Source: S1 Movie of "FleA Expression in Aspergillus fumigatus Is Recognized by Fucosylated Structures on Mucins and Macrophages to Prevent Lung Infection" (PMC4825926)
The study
FleA is a fucose-binding lectin made by the mould Aspergillus fumigatus, whose role was unknown. The authors use recombinant FleA, fleA-deleted strains and an inhibitor to test what it does in contacts between conidia (asexual spores) and lung mucins, macrophages and mouse lungs.

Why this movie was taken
It is part of the basic description of FleA protein in the fungus. The strain carries FleA fused at its C-terminus to RFP, expressed from its own promoter at the native locus; red reports FleA-RFP. The parent strain also carries a nuclear histone-GFP, but the paper does not say whether green is included here. The paper does not say which tagged transformant is shown. Single panel; the red signal appears laid over a grey transmitted-light image. Live culture at 37°C on an inverted microscope with a 60x oil objective; the time course was carried out over 27 hours. The printed clock runs from 0.003 to 24.003 hours in the usable frames. Scale bar 5 µm.

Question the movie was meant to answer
Does the FleA-RFP signal in the conidia change over the time filmed, and if so when, and how does it relate to any change in the cells?

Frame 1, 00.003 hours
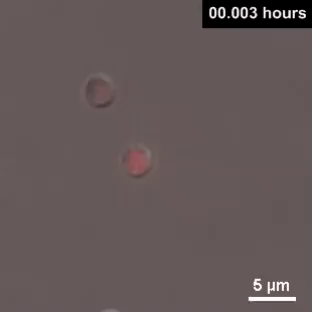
These are asexual spores of *Aspergillus fumigatus*, each a single cell packed for dispersal: a dehydrated, nearly idle cytoplasm inside a rigid wall coated with melanin and hydrophobin. In other work, warmth, water and nutrients break this dormancy. The spore takes up water, loosens its wall and swells evenly for several hours, then polarises and pushes out a germ tube that becomes a hypha. FleA binds fucose, a sugar on host mucins and cell surfaces, so when the fungus carries it bears on which stage could make such contacts. Because FleA-RFP is driven by the native promoter, its signal reports the balance of FleA synthesis, dilution, loss and breakdown as the spores sit at 37°C.

At the start, the two conidia in full view are still resting: each is round, about 3 µm across, and without a germ tube. FleA-RFP is already present, so the spore was probably loaded with it while forming on the parent mould. The load appears unequal: one conidium is strongly labelled across most of its body, while its neighbour has only a faint central signal, which could include autofluorescence or reflect a different focal height. The image cannot separate FleA in the cytoplasm from FleA at the wall.

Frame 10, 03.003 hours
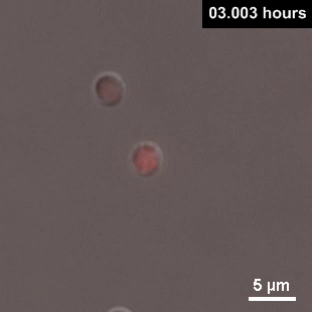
Three hours at 37°C have not visibly brought either conidium out of its resting form: both remain round, about 3 µm across, with no measurable swelling and no germ tube. In other work, early activation, including water uptake, restarted metabolism and translation of stored mRNA, can precede visible swelling, so the spores may already be waking inside unchanged walls.

The strongly labelled conidium keeps most of its FleA-RFP, arguing against rapid loss or breakdown of the inherited pool. Stable signal could mean that little FleA is being made or destroyed, or that the two balance. The label now looks more even and slightly mottled across the cell, but the focus also changed, so this is not good evidence that FleA moved. The neighbour stays faint through that change, making a real difference in load or fluorescence more likely than focal height alone.

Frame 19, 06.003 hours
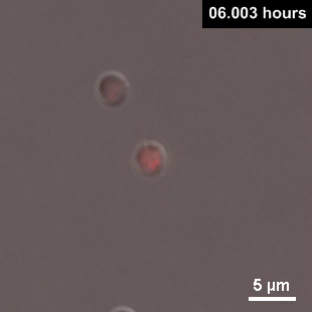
Six hours in, both conidia still have the form of resting spores: round, with no clear increase in diameter and no germ tube. In rich medium at 37°C, most *A. fumigatus* conidia swell within about four hours and have put out a germ tube by five to six (PMC3424117), so these two are markedly slow, perhaps because of the medium, repeated illumination or normal variation between spores. Waking that does not change cell size would not be seen here.

The strongly labelled conidium still holds essentially all its FleA-RFP, extending the evidence for a durable pool. With no measurable growth, there is also little dilution to lower it. The neighbour remains much weaker, so the difference in load persists.

The label has become less even, with a brighter patch near one edge of the strong conidium and a small off-centre patch in the faint one. FleA could be gathering in part of the cytoplasm or at the wall, but both patches lie toward the same side and the strong one varies, so focus or channel alignment may contribute.

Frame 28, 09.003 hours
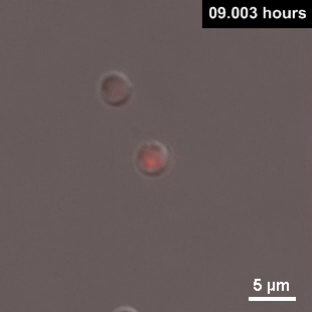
Nine hours have still not produced convincing swelling: both conidia are round, with no germ tube. Both outlines look wider at nine hours than at eight, but the two spores change together, within one step, just as the contrast at their edges changes. A shift of focus explains that better than growth. The spores are therefore either dormant or in an activation stage that leaves the wall unstretched.

The strong conidium keeps nearly all its FleA-RFP, now concentrated in a brighter patch inside the cell, away from the edge. The patch changed place over these hours, which fits FleA in mobile cytoplasm or a compartment better than a spot fixed in the wall, although a rotating spore could look similar. The faint neighbour's patch did not shift the same way, so channel misalignment alone is a weaker explanation than I suggested. The patch is close to the finest detail this compressed recording can hold, so its exact shape and place are uncertain.

Because the summed signal barely changes while the patch forms, the label is being rearranged in the image rather than lost.

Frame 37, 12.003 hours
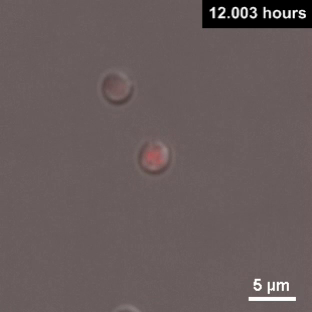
The conidia have not moved toward germination: both stay round, a little over 3 µm across and without a germ tube. At twelve hours they are either still dormant or in an activation stage that does not enlarge the cell.

Inside the strong conidium, FleA-RFP goes from one main patch to at least two smaller ones separated by a dimmer gap at about eleven hours, then gathers nearer the cell centre at twelve. FleA is probably in the cell interior, perhaps in cytoplasm around vacuoles, lipid bodies or the nucleus that exclude it. Slow rearrangement of those contents could explain the change, but focus shifts at the last step, and a turning spore would look similar.

The summed signal at twelve hours is less than a tenth below that of the first hours, so nearly all the pool persists. Bleaching or slow turnover could account for so small a decline. The neighbour stays faint, with no sign that it has begun making FleA.

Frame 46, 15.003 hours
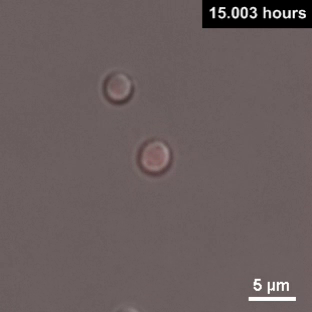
The strongly labelled conidium is probably leaving dormancy: between fourteen and fifteen hours it widens by about 5%, from roughly 3.5 to 3.7 µm, still round and without a germ tube. Its neighbour keeps its size over the same hour, so focus alone is a poor explanation. Water uptake with wall loosening would produce this even growth.

FleA-RFP changes with it. The label gathers into a central patch at fourteen hours, and within the next hour the patch gives way to a weak, diffuse signal. The change is mainly a spreading of the label: its brightest values fall by about 60%, but the signal summed over the whole cell falls only by about a fifth, and it reaches further from the centre. FleA has probably dispersed from a compact region through the swelling cytoplasm, or the patch has moved out of focus in this cell. The neighbour's label does not blur in the same hour, so a general focus shift is less likely.

A 5% wider sphere has about 15% more volume, which dilutes FleA but does not lower its total. Breakdown, release or bleaching could explain the missing fifth. Whether the total keeps falling will tell more than the vanished patch.

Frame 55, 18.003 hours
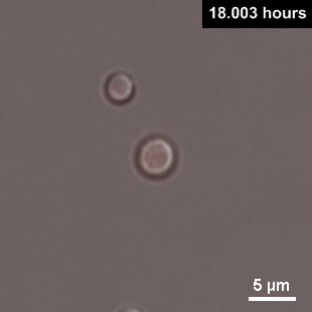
The strongly labelled conidium is now clearly in isotropic swelling, the first growth stage of germination. It widens steadily from about 3.7 to roughly 4.4 µm, which raises its volume about 1.7-fold, yet stays round, with no germ tube. Water uptake and new wall added all round the cell probably drive this. Its neighbour stays just over 3 µm across, so focus cannot explain the growth, and the two spores in the same medium have broken dormancy at different times, if the neighbour has at all.

FleA-RFP does not gather again in the swelling spore: it stays diffuse and pales, leaving only a weak interior tint by eighteen hours. Dilution into the larger cell explains part of that paling. Yet the signal summed over the cell, which dilution would not change, is steady to sixteen hours and then falls to about half its starting level by eighteen. FleA is therefore probably being lost as well as spread, by breakdown or release. The neighbour's sum hardly changes over these hours, which argues against bleaching alone, though spread beyond the cell outline could hide part of the signal.

Any new FleA synthesis is too small to restore the signal, which suggests that FleA belongs mainly to the resting spore's stored protein.

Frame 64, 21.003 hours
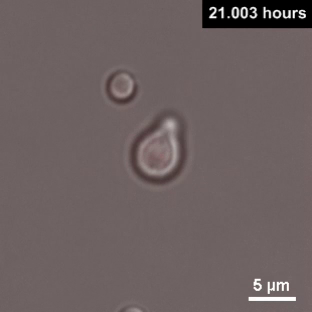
The swollen conidium has broken symmetry and is germinating: after widening to about 4.7 µm as a sphere by nineteen hours, it becomes teardrop-shaped by twenty, and by twenty-one a germ tube projects roughly 2 µm from one side. New growth is now concentrated at one site, where, in other work, actin-guided vesicles deliver membrane and wall-building enzymes. Polarity adds to general expansion rather than replacing it: the mother cell goes on widening, to about 5.4 µm, at much the same rate as during swelling.

FleA-RFP keeps falling through the last of the swelling and the break in symmetry. Summed over the spore body, it is about a third of its starting level by twenty hours and little changed at twenty-one, when only a weak, mottled interior tint remains. The loss is therefore spread over the swelling phase and is largely complete as the tube appears, rather than finished long before it. The tube has no visible label; the bright tip looks like refraction. The new growth shows no sign of strong FleA synthesis or transfer, and the small specks at twenty-one hours are too faint to call a rise.

The neighbour stays just over 3 µm wide, and its faint tint dims slightly too, so bleaching or focus may contribute to the late decline in both cells.

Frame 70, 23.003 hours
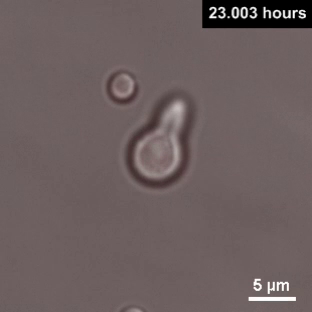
The germinated conidium is now in sustained polar growth: its tube advances by about 1.3 µm in the first hour and 0.8 µm in the second, reaching roughly 4.3 µm beyond the spore body. Growth stays at the site chosen at polarisation, consistent with an established tip receiving vesicles of membrane and wall-building enzymes. The mother cell is also still growing, from about 5.4 to 6.0 µm across, so wall is being added or stretched around the body while the tip extends. Its neighbour's unchanged outline argues against focus as the cause. A paler area in the body at twenty-three hours could be an enlarging vacuole, though focus could also produce it.

FleA-RFP lingers as a weak patch in the mother cell at twenty-two hours, then is barely distinguishable an hour later. The tube shows no label throughout, so this remnant is not visibly carried into new growth, and tube extension has not restarted detectable FleA production. Further dilution, breakdown, bleaching or focus could explain the last fading; the background tint also shifts at twenty-three hours, so so faint a change cannot be sized.

The neighbour remains small, round and nearly unlabelled, apparently ungerminated.

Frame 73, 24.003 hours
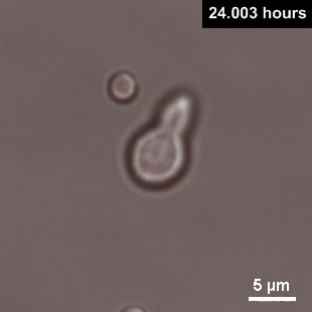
The germinated conidium is still growing at its established tip, but more slowly: the tube gains only about 0.6 µm this hour, after about 1.3 and 0.8 µm in the previous two. A lull in vesicle delivery, or wall-building shared with the body, could explain this, but tilt and focus are uncertain and three intervals do not establish a lasting slowdown. The mother cell keeps broadening, from about 6.0 to 6.3 µm, so part of the growth still goes into the body. Its interior is mottled, and the pale centre has not become a distinct compartment, so my vacuole suggestion remains unsupported.

FleA-RFP does not return. The mother cell keeps only a faint tint, hardly different from its neighbour's, and the tube has no visible label. In this one germinating spore, a pool that lasted about half a day dispersed as swelling began, declined through swelling and polarisation, and stayed low during tube growth, fitting a protein stored mainly in resting conidia. The neighbour, weakly labelled throughout and still ungerminated, shows that low FleA-RFP alone does not mark or trigger germination.

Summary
A resting conidium carries stored protein inside a rigid wall. When it activates, it swells evenly, then concentrates growth at one site and makes a germ tube. Here, one conidium stayed round, a little over 3 µm across, and rich in FleA-RFP for roughly fourteen hours, with the label shifting between patches inside the cell. It began to widen between fourteen and fifteen hours, as its FleA-RFP spread from a compact patch into a weak, diffuse signal. It reached about 4.4 µm by eighteen hours, was teardrop-shaped by twenty, and carried a 2 µm germ tube by twenty-one. The tube was almost 5 µm long at twenty-four hours and never visibly labelled, while the spore body kept widening to about 6.3 µm. Water uptake and new wall probably drove the swelling; the tube fits vesicle delivery to one site. FleA was probably loaded during spore formation, then dispersed, diluted and degraded or released without detectable replacement. That fits other work in which antibody against the lectin stained conidia far more than hyphae (PMC3858362). The weakly labelled neighbour stayed just over 3 µm across and did not germinate.

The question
Yes, FleA-RFP changes, but the movie answers only partly. In the strong conidium, the summed signal falls by less than a tenth over twelve hours. As swelling starts, between fourteen and fifteen hours, the brightest signal drops by about 60%, but the sum drops by only about a fifth, so this step is mostly spreading. The sum is down to about half its starting level by eighteen hours and a third by twenty, and is close to nothing by twenty-four. The loss therefore accompanies swelling and is largely complete as the germ tube appears at twenty to twenty-one hours. The link rests on one cell. The neighbour's tint fades only modestly before the background tint shifts late, so bleaching alone is unlikely, but no unlabelled control is shown and focus drifts, so the exact size and cause stay open. Breakdown, release and bleaching cannot be separated; dilution can explain paling but not loss of the sum.

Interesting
1. FleA-RFP goes from a compact patch to a diffuse signal within the hour that swelling begins, with little change in total. A hydrating, more fluid cytoplasm could let stored FleA disperse. Confidence is moderate to low because the patch may simply have moved out of focus. Z-stacks through activation, with photobleaching recovery of FleA-RFP before and after, would test this.

2. The summed FleA-RFP then falls to about half during swelling and a third by polarisation. Activation could trigger breakdown or release. Confidence is moderate for a real fall and low for its cause. Protease inhibitors, blots of spores and medium, and a bleaching control would test it.

3. The strongly labelled spore germinates while its weakly labelled neighbour does not. Load could reflect spore maturity or viability, or the pairing could be chance. That they differ is clear; any link to FleA is very uncertain with two cells. Sorting spores by FleA-RFP, adding a viability stain and comparing germination with the fleA deletion would test it.

